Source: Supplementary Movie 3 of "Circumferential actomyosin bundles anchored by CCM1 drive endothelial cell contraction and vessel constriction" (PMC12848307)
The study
The authors use living zebrafish embryos to ask how endothelial cells, which form the vessel wall, change in number, shape and position while the intersegmental vessels (ISVs) of the trunk remodel between 2 and 4 days post fertilisation (dpf), and how the actin cytoskeleton is involved.

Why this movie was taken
It follows one venous ISV from 2 to 3 dpf, to complement measurements from still images with direct observation. The embryo carries Tg(fli1:GAL4FF); Tg(UAS:EGFP-UCHD), an actin reporter in endothelial cells that shows cortical actin and the actin at cell-cell junctions, so cell outlines can be followed. No treatment is described. The single channel is shown in inverted grey, so darker means more signal. The two panels are the same vessel split into its front side (left) and back side (right). A venous ISV connects to the dorsal longitudinal anastomotic vessel and the posterior cardinal vein; neither is labelled in the frames. The printed clock runs from 00h00m to 17h30m over 36 frames, about 30 min apart. Scale bar 20 µm.

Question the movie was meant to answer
What do the individual endothelial cells of a venous ISV do over this period?

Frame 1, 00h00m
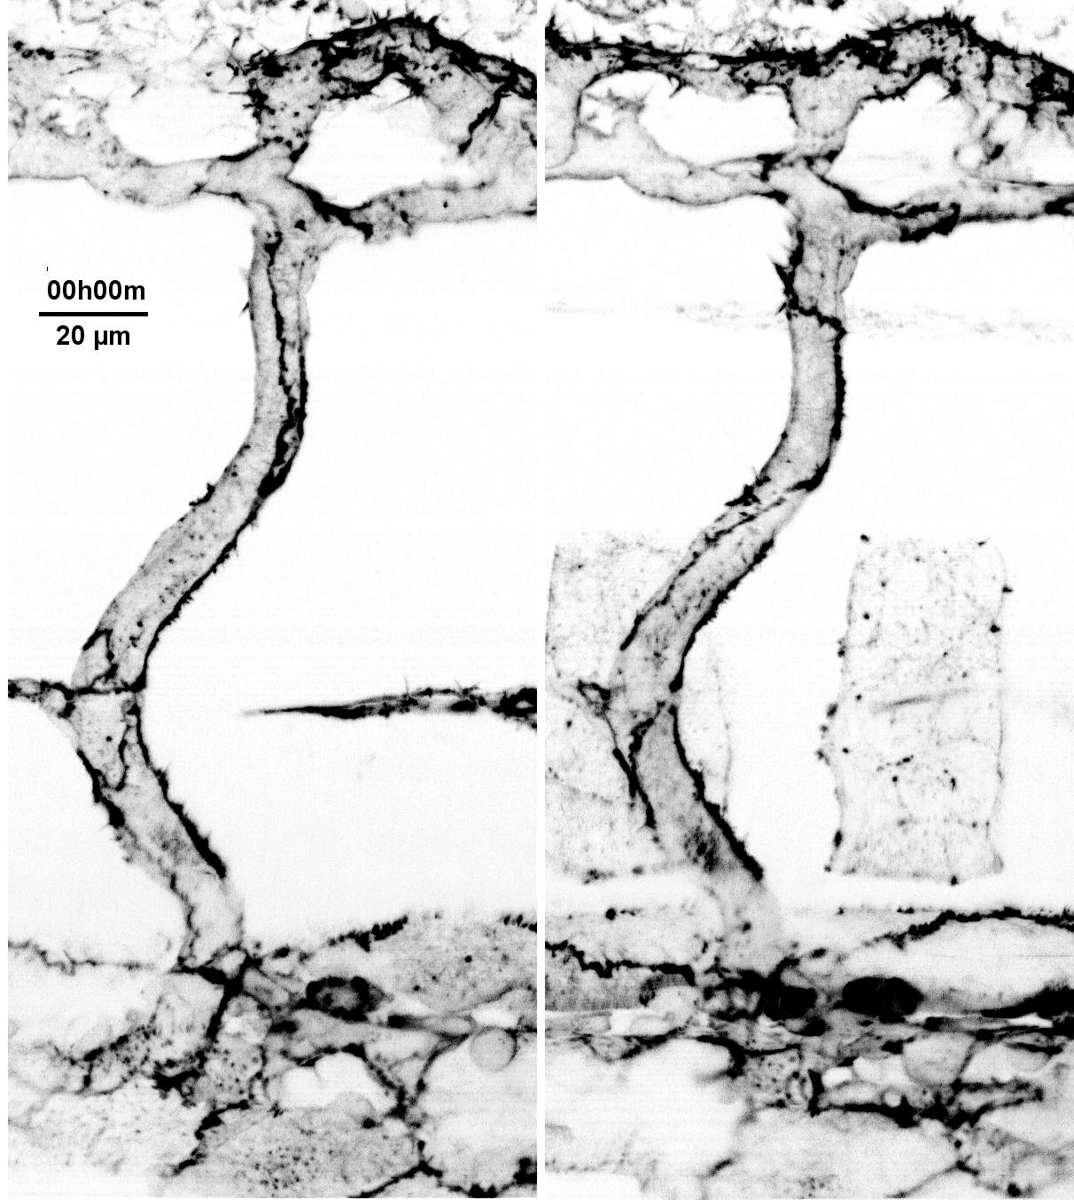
This intersegmental vessel is a tube of a few thin endothelial cells, wrapped around a lumen and sealed to one another by junctions. As a venous ISV it should drain blood from the dorsal longitudinal anastomotic vessel to the posterior cardinal vein. EGFP-UCHD binds filamentous actin, so the strongest signal marks junctional belts and dense cortical actin, while the faint wash is the thin cell body. Because junctions outline cells, the movie can test whether cells move, change shape, divide or leave while the vessel remodels.

At about 2 dpf the vessel already looks lumenised, roughly 10 µm wide and continuous from the dorsal vessels to the ventral axial vessels. Junctions run lengthwise along the dorsal stretch and cross or angle over the wall in several places, so neighbouring cells overlap along the tube and probably share its circumference there. Where few junctions show, one cell may wrap the whole tube, though a single frame cannot settle this. Short actin spikes on the wall suggest the cells still extend filopodia.

At mid-height, thin fli1-positive processes lie along what is probably the horizontal myoseptum, one touching the vessel; these may be parachordal lymphatic precursors. The large rectangular cells behind are probably notochord cells. Flow and cell movement cannot be judged yet.

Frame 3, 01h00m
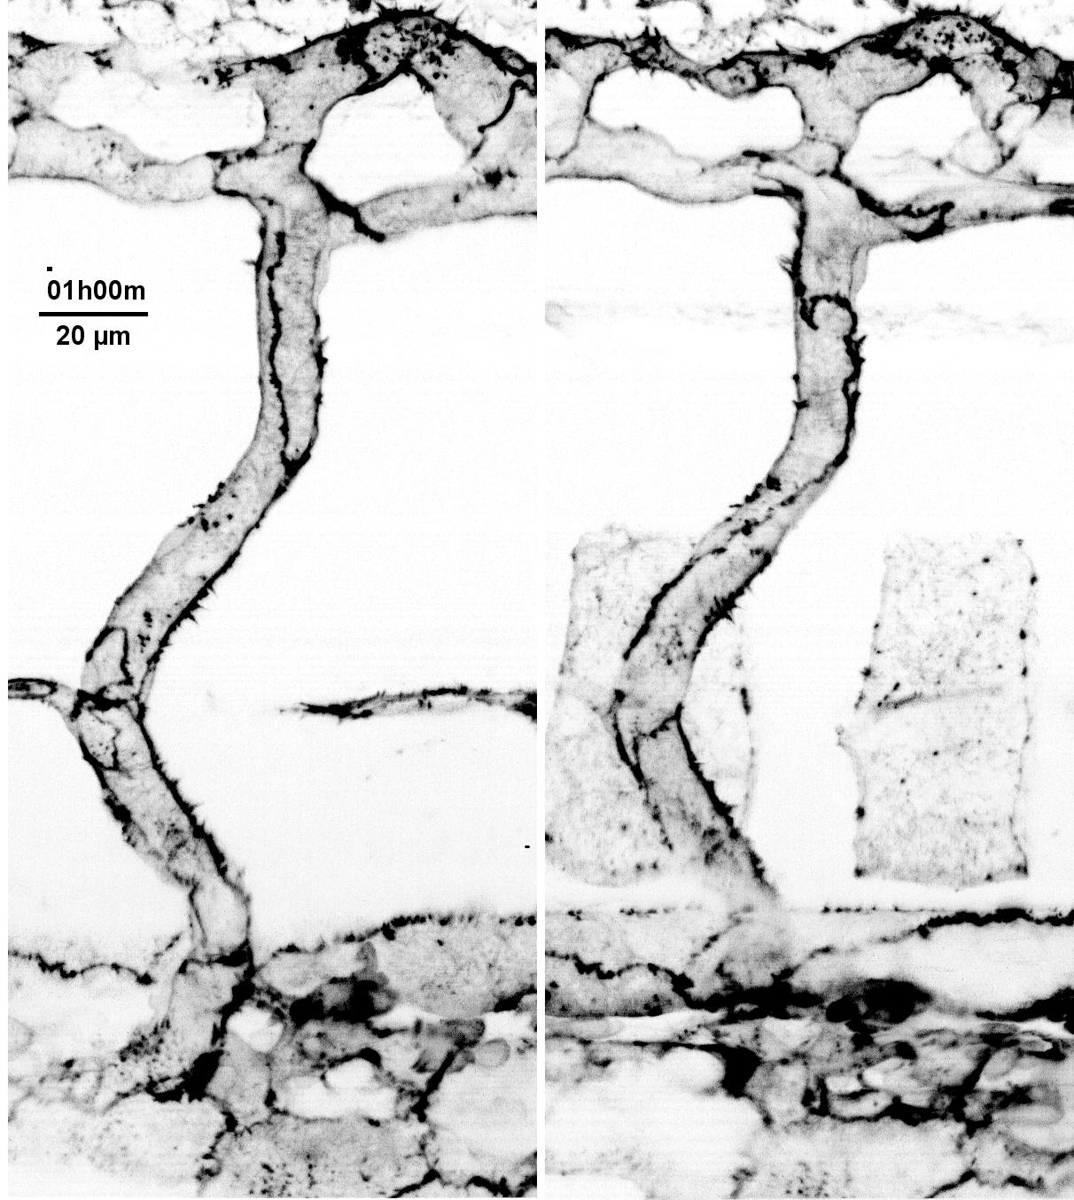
The endothelial cells are already shifting their borders within an hour, while the tube stays sealed and continuous. In the dorsal stretch, two lengthwise junctions that ran close together on the front wall now lie farther apart, nearer opposite sides. The cell face between them has broadened there, so neighbours are probably re-dividing the circumference. The tube has also widened slightly, from roughly 9 to 11 µm, so lumen expansion or a small rotation could contribute. On the back wall, a jagged transverse junction has become a rounded arch, which fits local junction remodelling, driven probably by actin-based protrusion and tension.

At the ventral root, the crowded actin-rich junctions have opened into a clearer crosswise border, with a broader channel below it toward the vein; this may reflect better inflation of the outlet, though flow is not visible. Near the myoseptum, the small junctional outlines persist with modest reshaping. I see no division or cell departure, and one hour is too short to establish net migration.

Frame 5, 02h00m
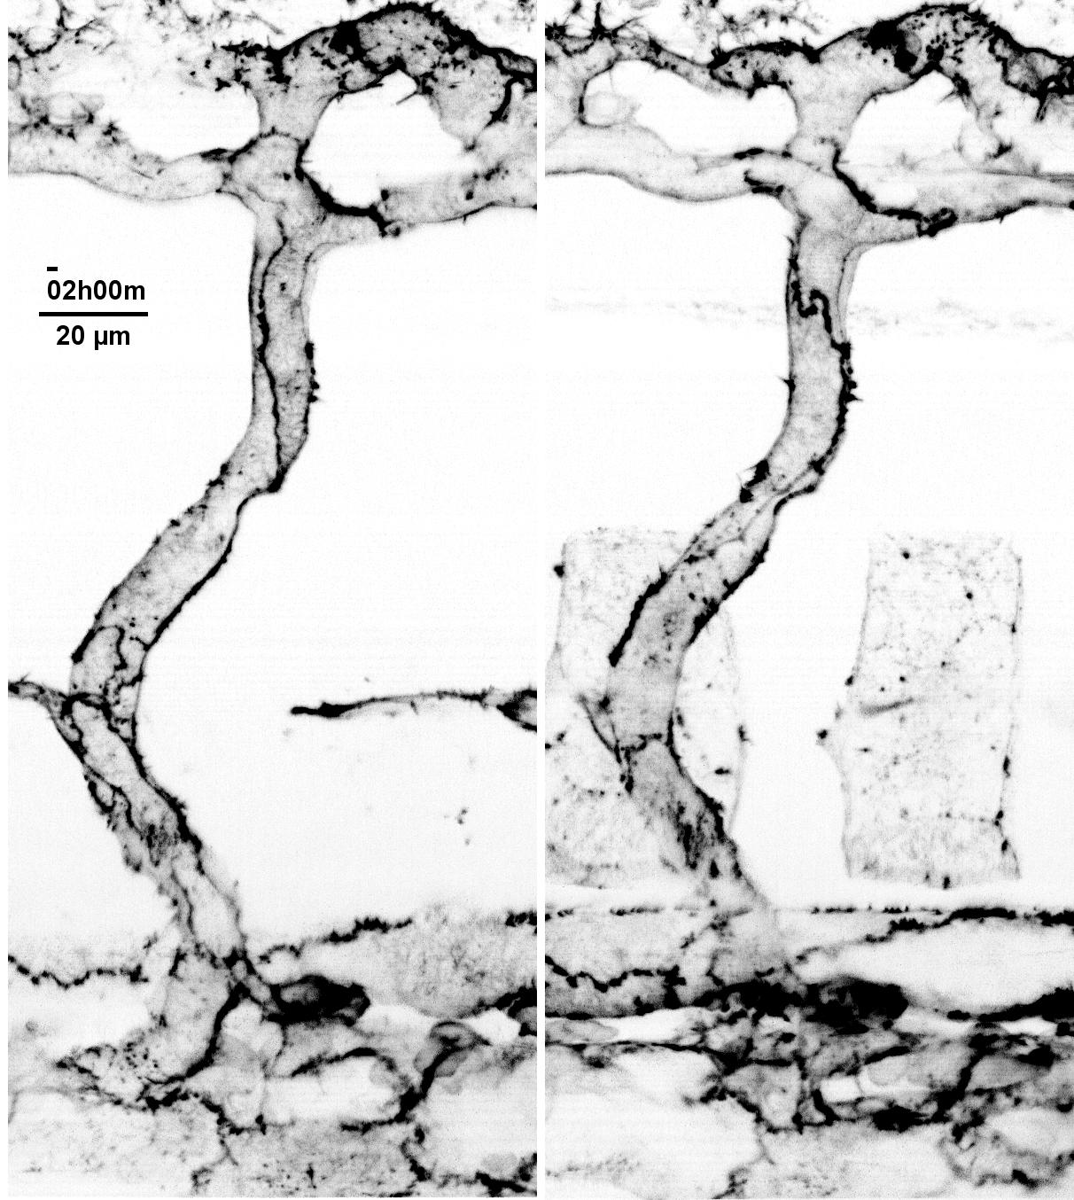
The cells of the ventral half are rearranging fastest, stretching their contacts along the tube axis. Just below the myoseptum, a ventral-pointing tongue of one cell on the front wall has been shrinking, from about 18 µm long at the start to about 10 µm by 01h30m. By 02h00m its outline is no longer closed and borders run much farther down the flank, with a new loop lower on the wall. One cell probably withdrew while its neighbour spread and contacts realigned, though junctions opening or merging could look similar. At the ventral root, the crosswise border becomes thinner and arched but still separates the tube from the outlet cell at 02h00m, so this contact is being reshaped rather than lost.

On the dorsal back wall, the rounded arch turns jagged and then into a deep hook, so cells there are remodelling a shared border without a clear net direction. The dorsal tube is no longer widening, and the bend below it has narrowed, perhaps through local wall contraction or lower internal pressure. The vessel stays continuous, with no visible division or departure.

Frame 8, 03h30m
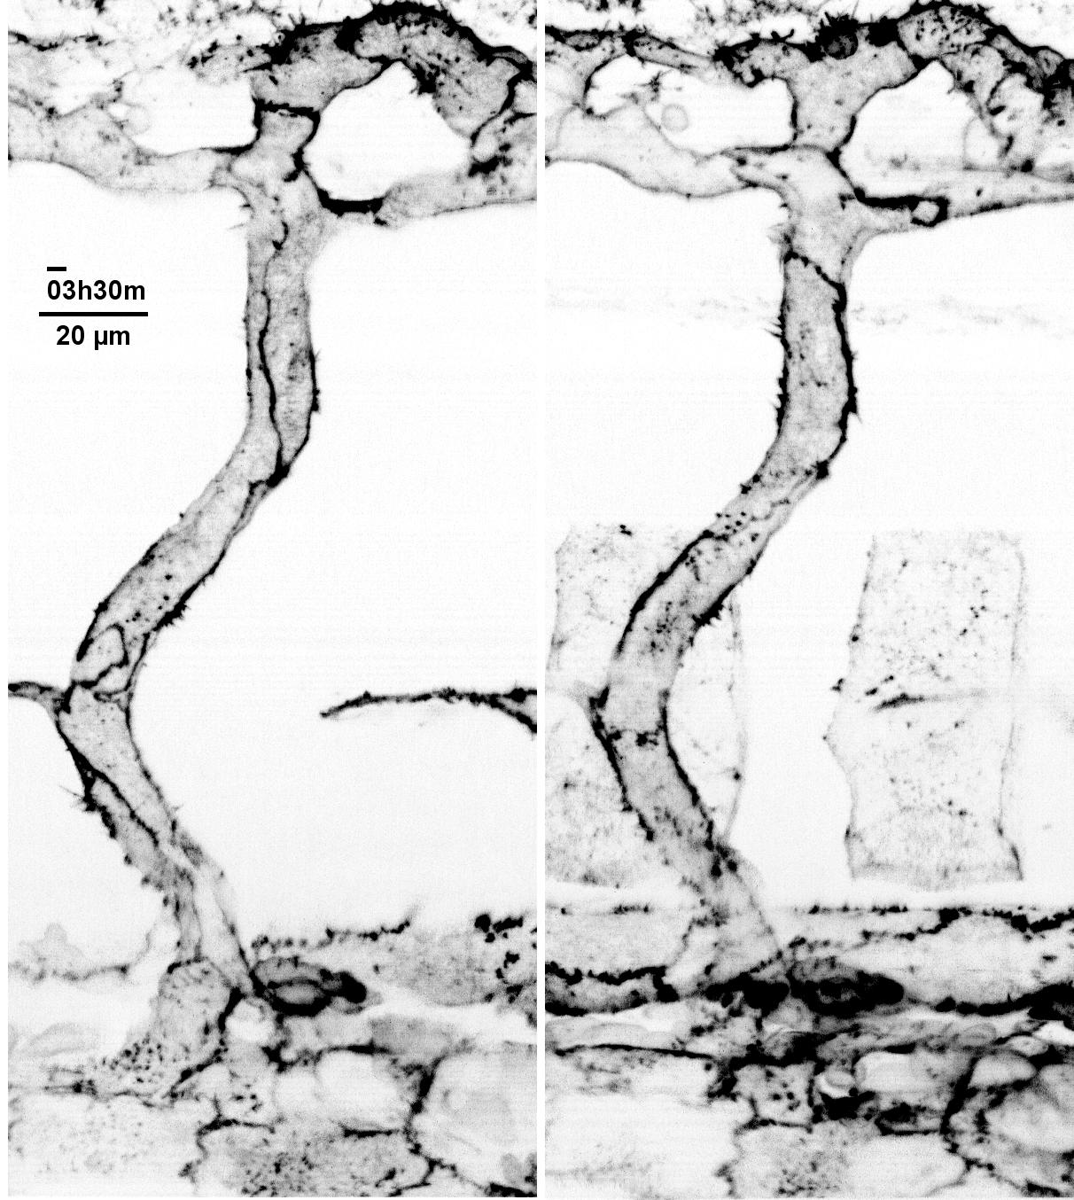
The endothelial cells are now tidying the borders they had thrown into folds, which fits junctions shortening under actomyosin tension after a protrusive phase. On the dorsal back wall, the deep hook unfolds within 30 minutes and becomes a nearly straight oblique border by 03h30m, sitting about 5 µm further dorsal. One cell's edge has probably advanced dorsally over the wall, though unfolding alone could account for some of this shift. Below the myoseptum, looped and crosswise contacts come and go until one long oblique junction dominates, so two cells probably share the circumference side by side there. The dense actin patch on that wall has dispersed.

The narrowed bend has reopened, so that constriction was transient. A crosswise junction is now distinct at the dorsal neck, suggesting a cell boundary between the ISV and the overlying vessel. Along the myoseptum, the free tip of the neighbouring process retracts steadily by about 5 µm. No division or departure is evident.

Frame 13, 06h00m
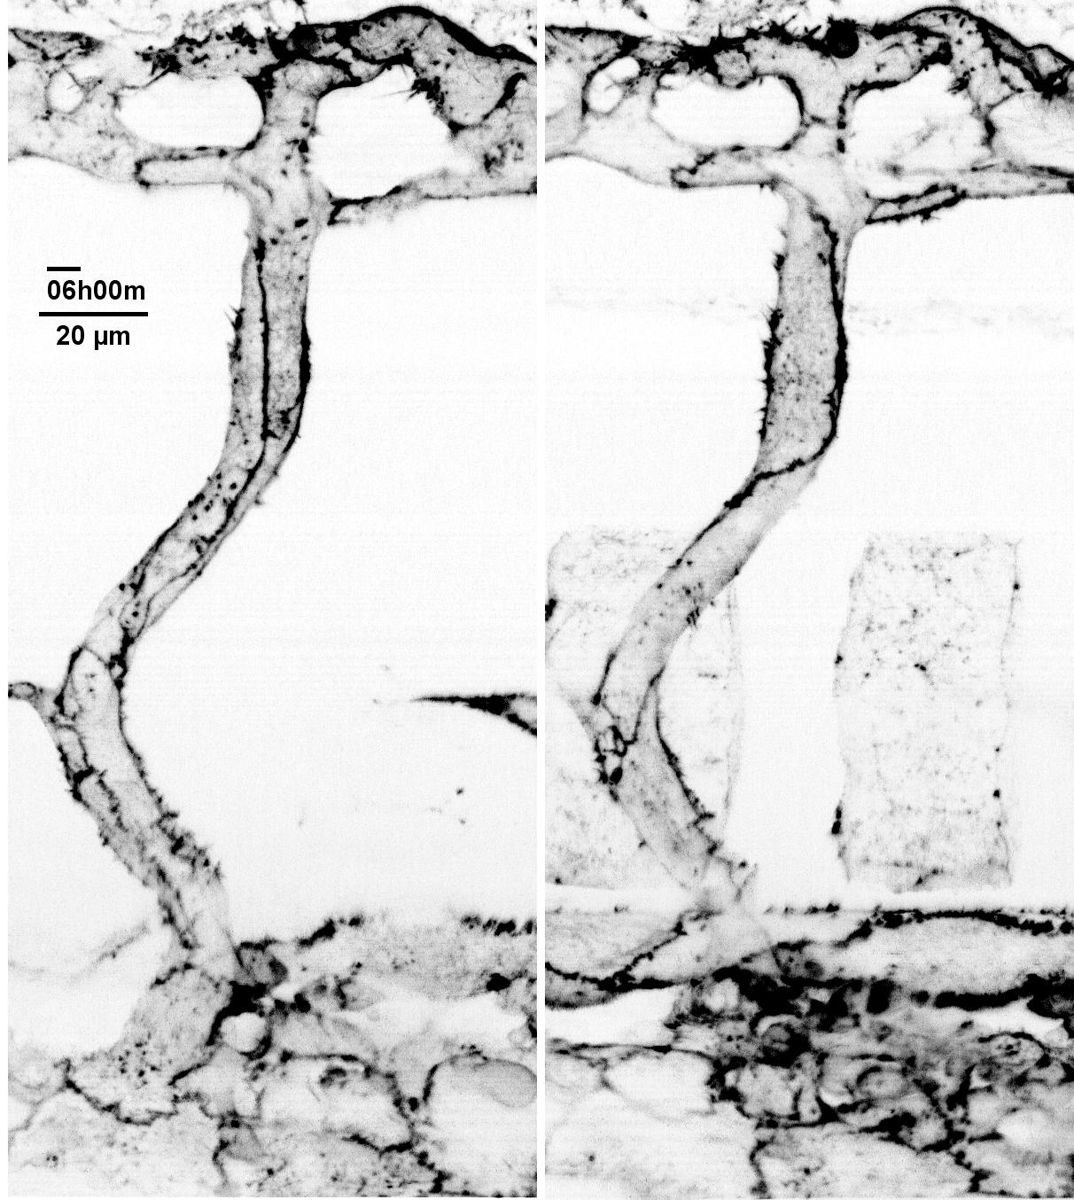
A ventral endothelial cell condenses and the vessel narrows around it for less than an hour, most likely a mitotic rounding. At 04h30m, where the authors place arrows, its broad back-wall face is replaced by a dense actin mass on one flank with streaks trailing ventrally. The tube there shrinks from about 13 to 15 µm to roughly 10 µm, and the cell above bulges ventrally by about 5 µm. Calibre and spread wall are back by 05h00m. Partial lumen collapse or a non-mitotic contraction could look similar, and half-hourly images show no clear daughters. In zebrafish ISVs, mitotic rounding can shrink the lumen beside the dividing cell (PMC4610218). The back-wall border just above becomes a tongue, then small actin-rich loops, so contacts there are actively remodelled.

Dorsally, the front-wall cell keeps its rounded ventral end at the bend. Below it, junctions that lay along the tube's edge shift onto the front face by 05h00m and bound a narrow strip running toward the myoseptum. This is probably a neighbour from the back wall wrapping further around the tube, though slight rotation could expose it. The back-wall cell's upper edge advances dorsally by about 10 µm, supporting migration over mere unfolding, and the dorsal tube widens to about 15 µm. The neck junction is gone, so it was not a fixed boundary. The myoseptal process retracts another 15 µm or so.

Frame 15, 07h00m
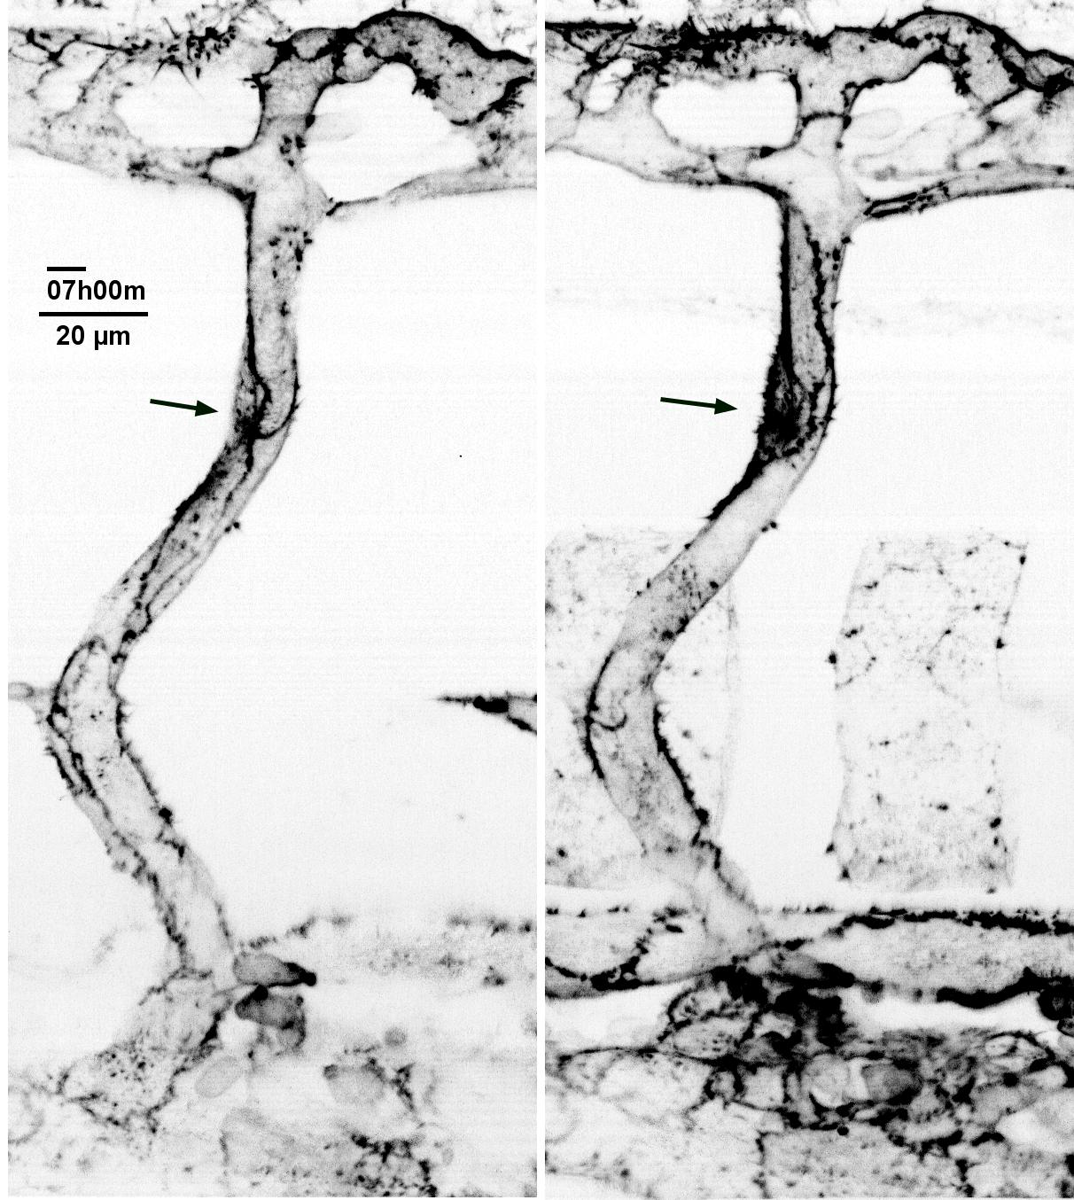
One endothelial cell in the dorsal stretch is probably contracting abruptly while its neighbour takes over the wall it gives up. Through 06h30m this cell still appears broad on the back wall, with only denser actin puncta. By 07h00m its actin is concentrated into a mass at the bend, where the authors place arrows, with a narrow, strongly bordered strip above it. Its spikes have largely gone dorsally and persist around the mass. The front-wall junction has shifted to one side, and the neighbouring cell now spans the face with a rounded ventral end.

The tube has narrowed locally from about 14 to 9 µm but stays continuous. Mitotic rounding would explain this sudden cortical condensation, resembling the 04h30m event, but contraction before migration or departure remains possible; no daughters are visible yet.

Below the myoseptum, the back-wall loops resolve into one small arch and calibre holds, so the narrowing is not vessel-wide.

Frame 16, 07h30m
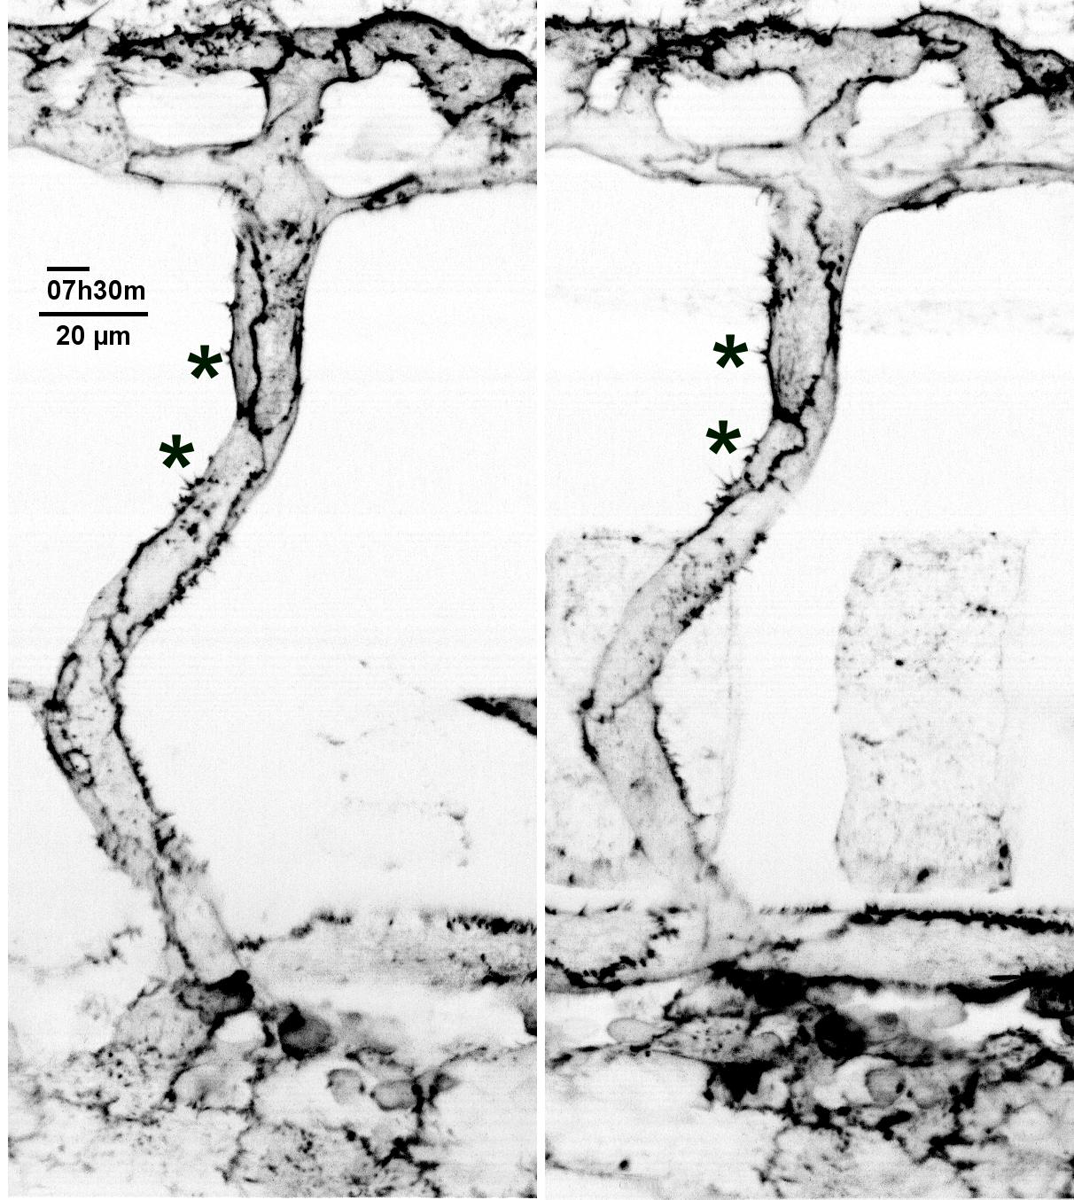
The actin-condensed endothelial cell has most likely just divided along the vessel axis. Where a single mass sat at the bend, two junction-bounded cells now lie end to end, marked by the authors' asterisks, with a short, strongly labelled border crossing the wall between them. That border is probably the new daughter-daughter junction, formed around the cytokinetic furrow. This supports mitotic rounding as the cause of the abrupt contraction, so the neighbour's wider coverage at 07h00m was probably passive.

The daughters divide the tube differently rather than unequally. The dorsal one holds about 40 µm of the dorsal back wall but only a narrow strip of the front. The ventral one holds about 15 µm of back wall, yet its front face runs about 40 µm from the bend toward the myoseptum. Both are respreading: the dorsal tube recovers from about 10 to 14 µm, and spikes return to the dorsal daughter's flank. The tube stays continuous, so the cell divided within the wall without visibly breaking it. In other zebrafish ISVs, multicellular tubes likewise keep their lumen through division (PMC4610218).

The resemblance to 04h30m makes mitosis more plausible there too, although clear daughters were not seen.

